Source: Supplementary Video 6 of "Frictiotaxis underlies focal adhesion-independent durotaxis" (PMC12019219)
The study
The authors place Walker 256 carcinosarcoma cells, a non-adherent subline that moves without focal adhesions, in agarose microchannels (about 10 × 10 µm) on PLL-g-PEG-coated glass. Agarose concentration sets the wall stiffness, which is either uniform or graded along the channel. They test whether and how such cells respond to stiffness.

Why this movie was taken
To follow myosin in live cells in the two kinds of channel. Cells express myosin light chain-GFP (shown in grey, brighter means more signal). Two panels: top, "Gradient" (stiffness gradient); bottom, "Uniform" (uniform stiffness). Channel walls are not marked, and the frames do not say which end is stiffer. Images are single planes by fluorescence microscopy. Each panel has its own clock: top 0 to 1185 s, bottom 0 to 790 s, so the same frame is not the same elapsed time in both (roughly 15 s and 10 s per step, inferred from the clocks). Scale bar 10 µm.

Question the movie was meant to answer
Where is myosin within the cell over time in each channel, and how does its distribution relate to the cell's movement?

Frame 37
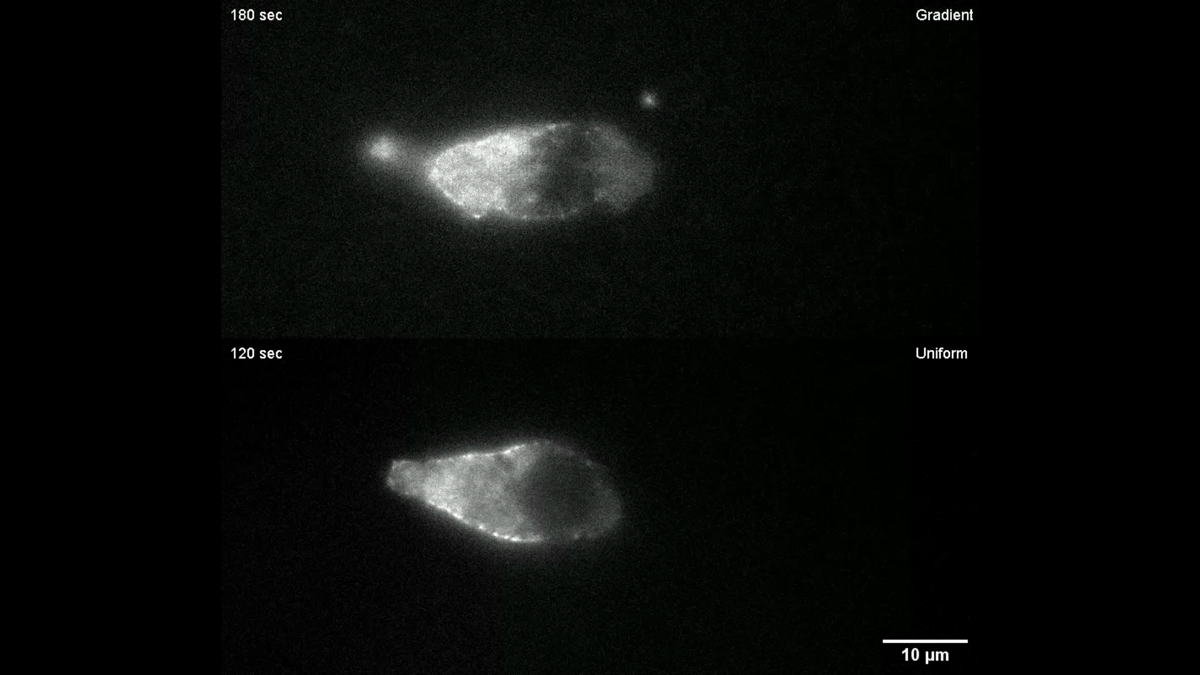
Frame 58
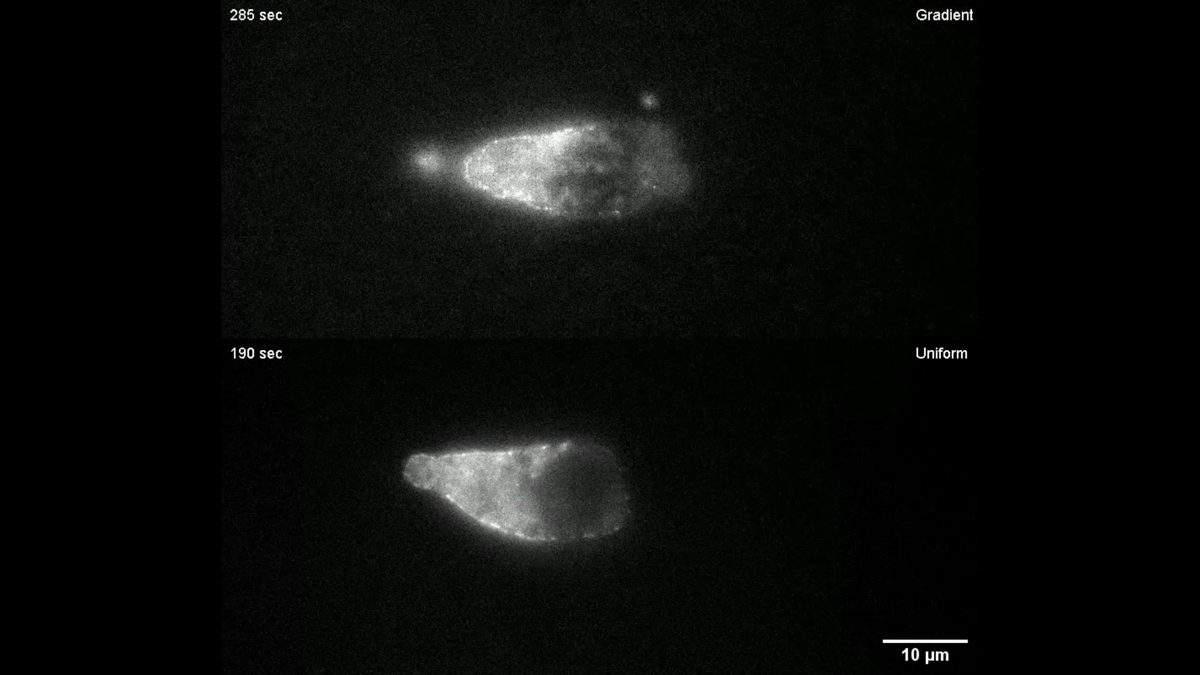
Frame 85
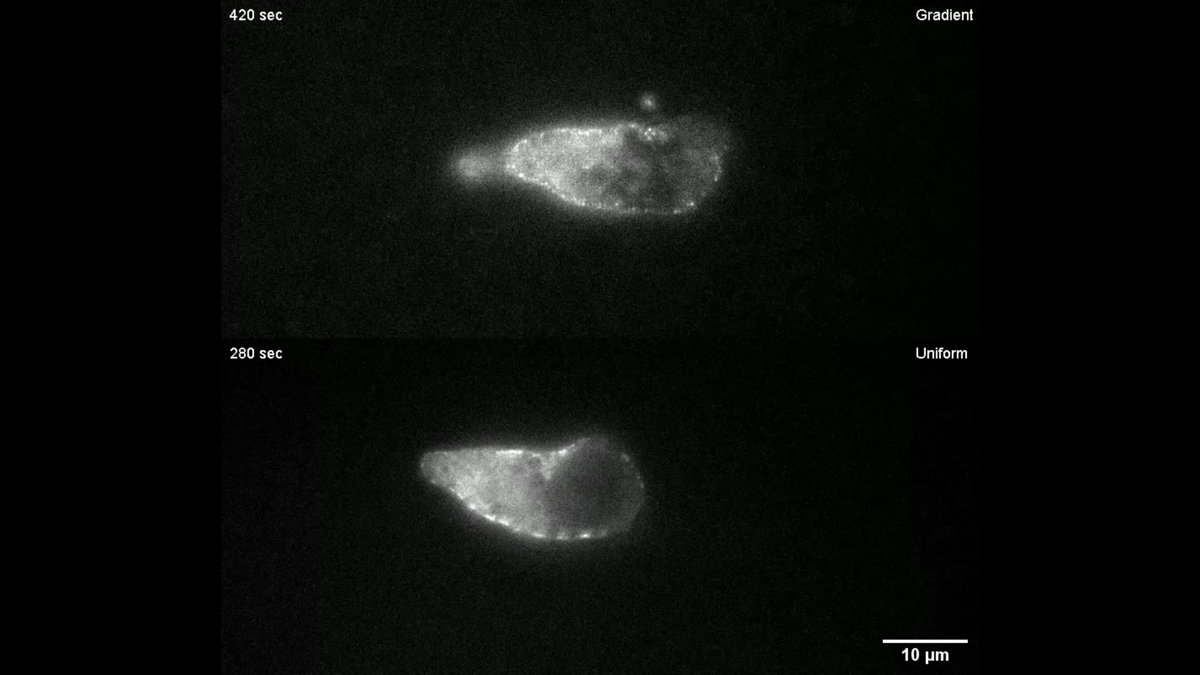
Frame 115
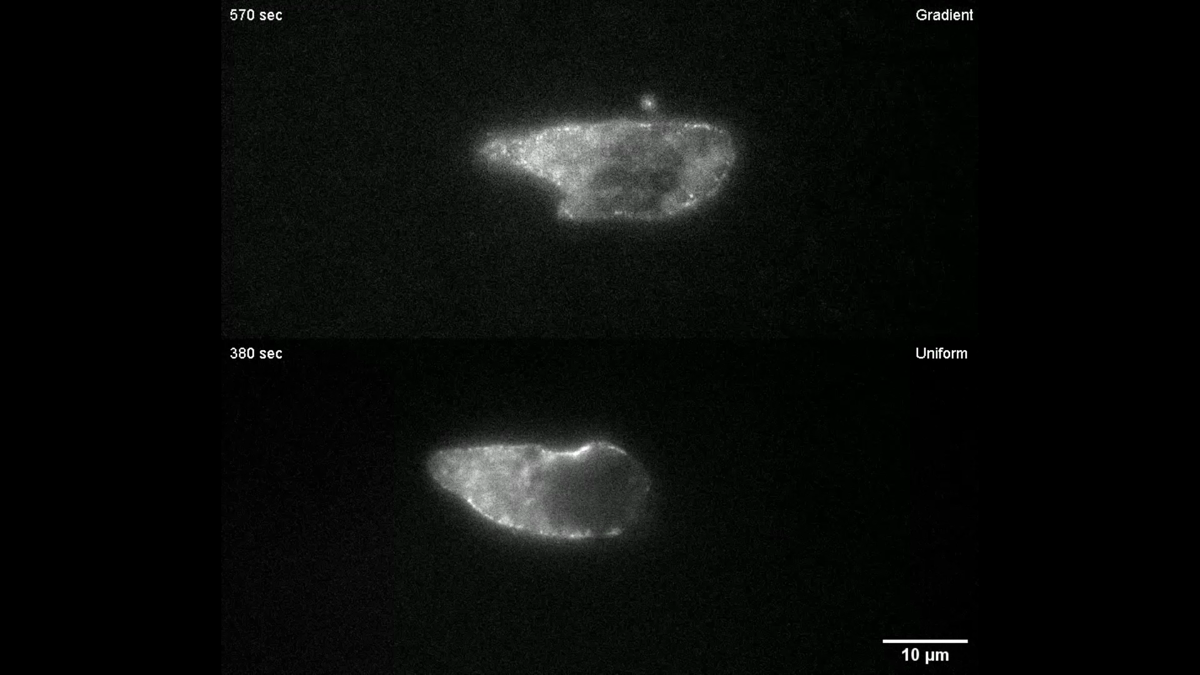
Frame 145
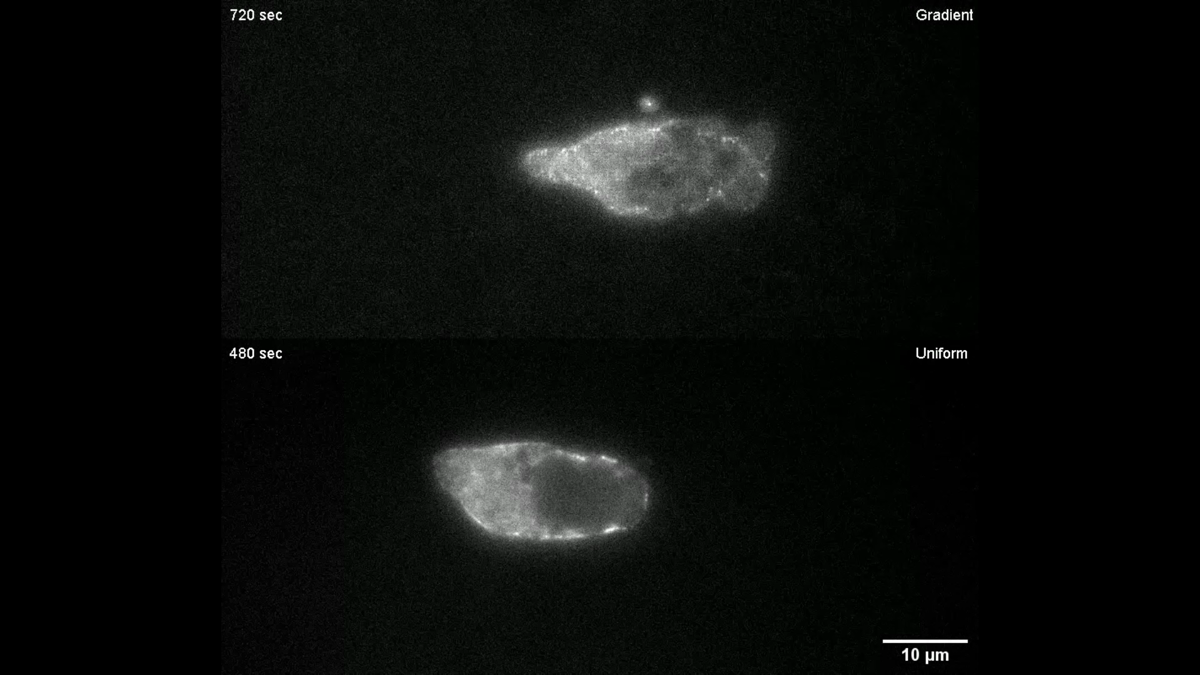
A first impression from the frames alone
Flank myosin and a cortical dent shift toward the old front long before the cell reverses. Seen: by 190 s the upper-flank MLC-GFP lies about 4 µm further forward than at 120 s, more than the cell has moved. From about 230 s this flank dents at the rear edge of the probable nucleus. By 380-420 s the dent and its myosin have spread forward over the nucleus while the cell is nearly stalled, and frontal streaks and then a band follow. Known: in the friction model for these cells, cortex should stay put or flow rearward relative to an advancing cell. Inference: flank cortical flow or assembly may have turned toward the old front hundreds of seconds before retraction at about 500 s, making this the earliest sign of the switch, earlier than the frontal streaks. New local assembly would look the same, because clusters cannot be traced individually.

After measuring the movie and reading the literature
Myosin brightens forward before reversal, without forward flow
In one confined cancer cell that turned around, myosin along the sides brightened toward the old front and one side dented beforehand, but its surface layer was not measurably flowing that way until about the time of the turn, and the paper already reports that actomyosin shifts before a reversal.

The test that would settle the mechanism, photomarking the cortex, cannot be run on these movies, and the flow test failed in the only other reversing cell. What follows on flow is one cell.

That cell advances, stalls near 460 s and then retracts its old front. The first reader saw myosin on the upper flank move forward and a dent appear beforehand. Both are there. From 120 to 190 s the forward limit of bright signal moves 2.9-4.1 µm while the cell's edges move 1.1-2.2 µm. A dent appears at about 220 s, is 1.4 µm deep at 300 s and nearly gone by 400 s. The upper flank's front-to-back ratio rises from 0.43 to 1.13 by 390 s; the lower reaches 0.94 at 480 s.

The proposed meaning, early flow toward the old front, is not supported. Relative to the cell, 14 of 16 usable flank windows within 60-260 s move rearward and 1 forward; at 310-460 s, 3 of 11 rearward and none forward; from 410 s, 22 of 28 forward. Windows overlap. The streak that made the 4 µm jump drifted rearward by 1.3 µm as it brightened. So local brightening, probably assembly with turnover, is my inference. Against it: two early windows are forward by 5 nm/s, the streak moved forward at about cell speed after 240 s, and one earlier analysis put parts of the flank slightly ahead of the cell at 270-370 s. Whole-cell signal barely shifts. The estimator read zero on a static bead, recovered a synthetic shift, and in the paper's retrograde-flow movie gave -1 to +8 nm/s for front-half cortex where correlation was above 0.3, with the cell moving at 32-34.

The dent is no clear herald: the one non-reversing cell beside it dents more deeply and continues. Frontal spots appear before or about with the dent, and the dent's spread over the nucleus is partly the nucleus shifting back.

In Video 8 a waist moves from 0.36 to 0.53 of cell length before reversal, which I place at 20.7 min by mid-point and the paper at about 22 min. The paper already shows the actomyosin peak crossing the centre beforehand (Fig. 5k), and this very cell is Fig. 5b. Its authors said PIV was not feasible.

Verdict: real observation, mechanism not supported, main message published.

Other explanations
1. Flank cortex flows toward the old front hundreds of seconds early (first reader): about 8%. For: brightness shift; 2 of 28 usable windows before 360 s forward. Against: 21 of those 28 rearward, and none of 11 forward at 310-460 s.

2. The dent is ordinary shape change with no bearing on reversal (compatible with the main explanation): about 50%. For: 1 of 1 non-reversing gradient cell also dents, deeper (2.4-2.7 µm near 550 s), and keeps going; its upper front/back ratio rises temporarily to 0.85. Against: that cell never reaches 1, the reversing cell does; and the channels differ.

3. The dent precedes the frontal streaks: not supported. Lower-front spots are visible by about 100 s and upper-front contrast is already 22-26 at 60-120 s, with steadier spots from 260 s. Upper-front spots before 260 s are intermittent, so order is only loosely set.

4. Focus, rotation or nuclear shift changes what the plane shows: about 15%. For: probable nucleus goes rearward from about 340 s. Against: area and total signal are stable and both flanks change.

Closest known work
Nearest: PMC12019219 (opened): same cell and movie; reports actomyosin profile inversion before reversal in a Lifeact cell. What is left: flank-resolved features in one myosin cell, which lag the advancing cell while the signal moves forward, and a flank dent.

PMC8595366 (opened, passages): HL60 in channels, light-evoked reversals; myosin redistributes more slowly than Cdc42, and direction flips before Cdc42 polarity. Differs: evoked, no flank cortex measured in what I read.

PMC4328143 (opened, passages): zebrafish stable-bleb cells; contractility fluctuations amplified into polarised cortical flow; belt-like cortical constriction. Differs: polarisation, no reversal passage returned.

PMC12849310 (opened; no match for reversal terms): retrograde flow in detached Dictyostelium.

PMC10457269, PMC5863766, PMC6705860: abstracts only.

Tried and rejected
Video 8 flow test: run, unusable (correlations 0.05-0.29). A wide segmentation included glow, so a tighter mask was used for the dent. Whole-cell intensity centre minus mid-point hardly changes (about -0.8 to -1.1 µm, 160-520 s), so it does not show the flank redistribution; this goes against a large relocation of total myosin. Windows with correlation under 0.4 were not counted. Reading Video 8's waist as a material marker was rejected, as it travels with the advancing cell (60.6 to 95.8 µm from 5.3 to 16 min).

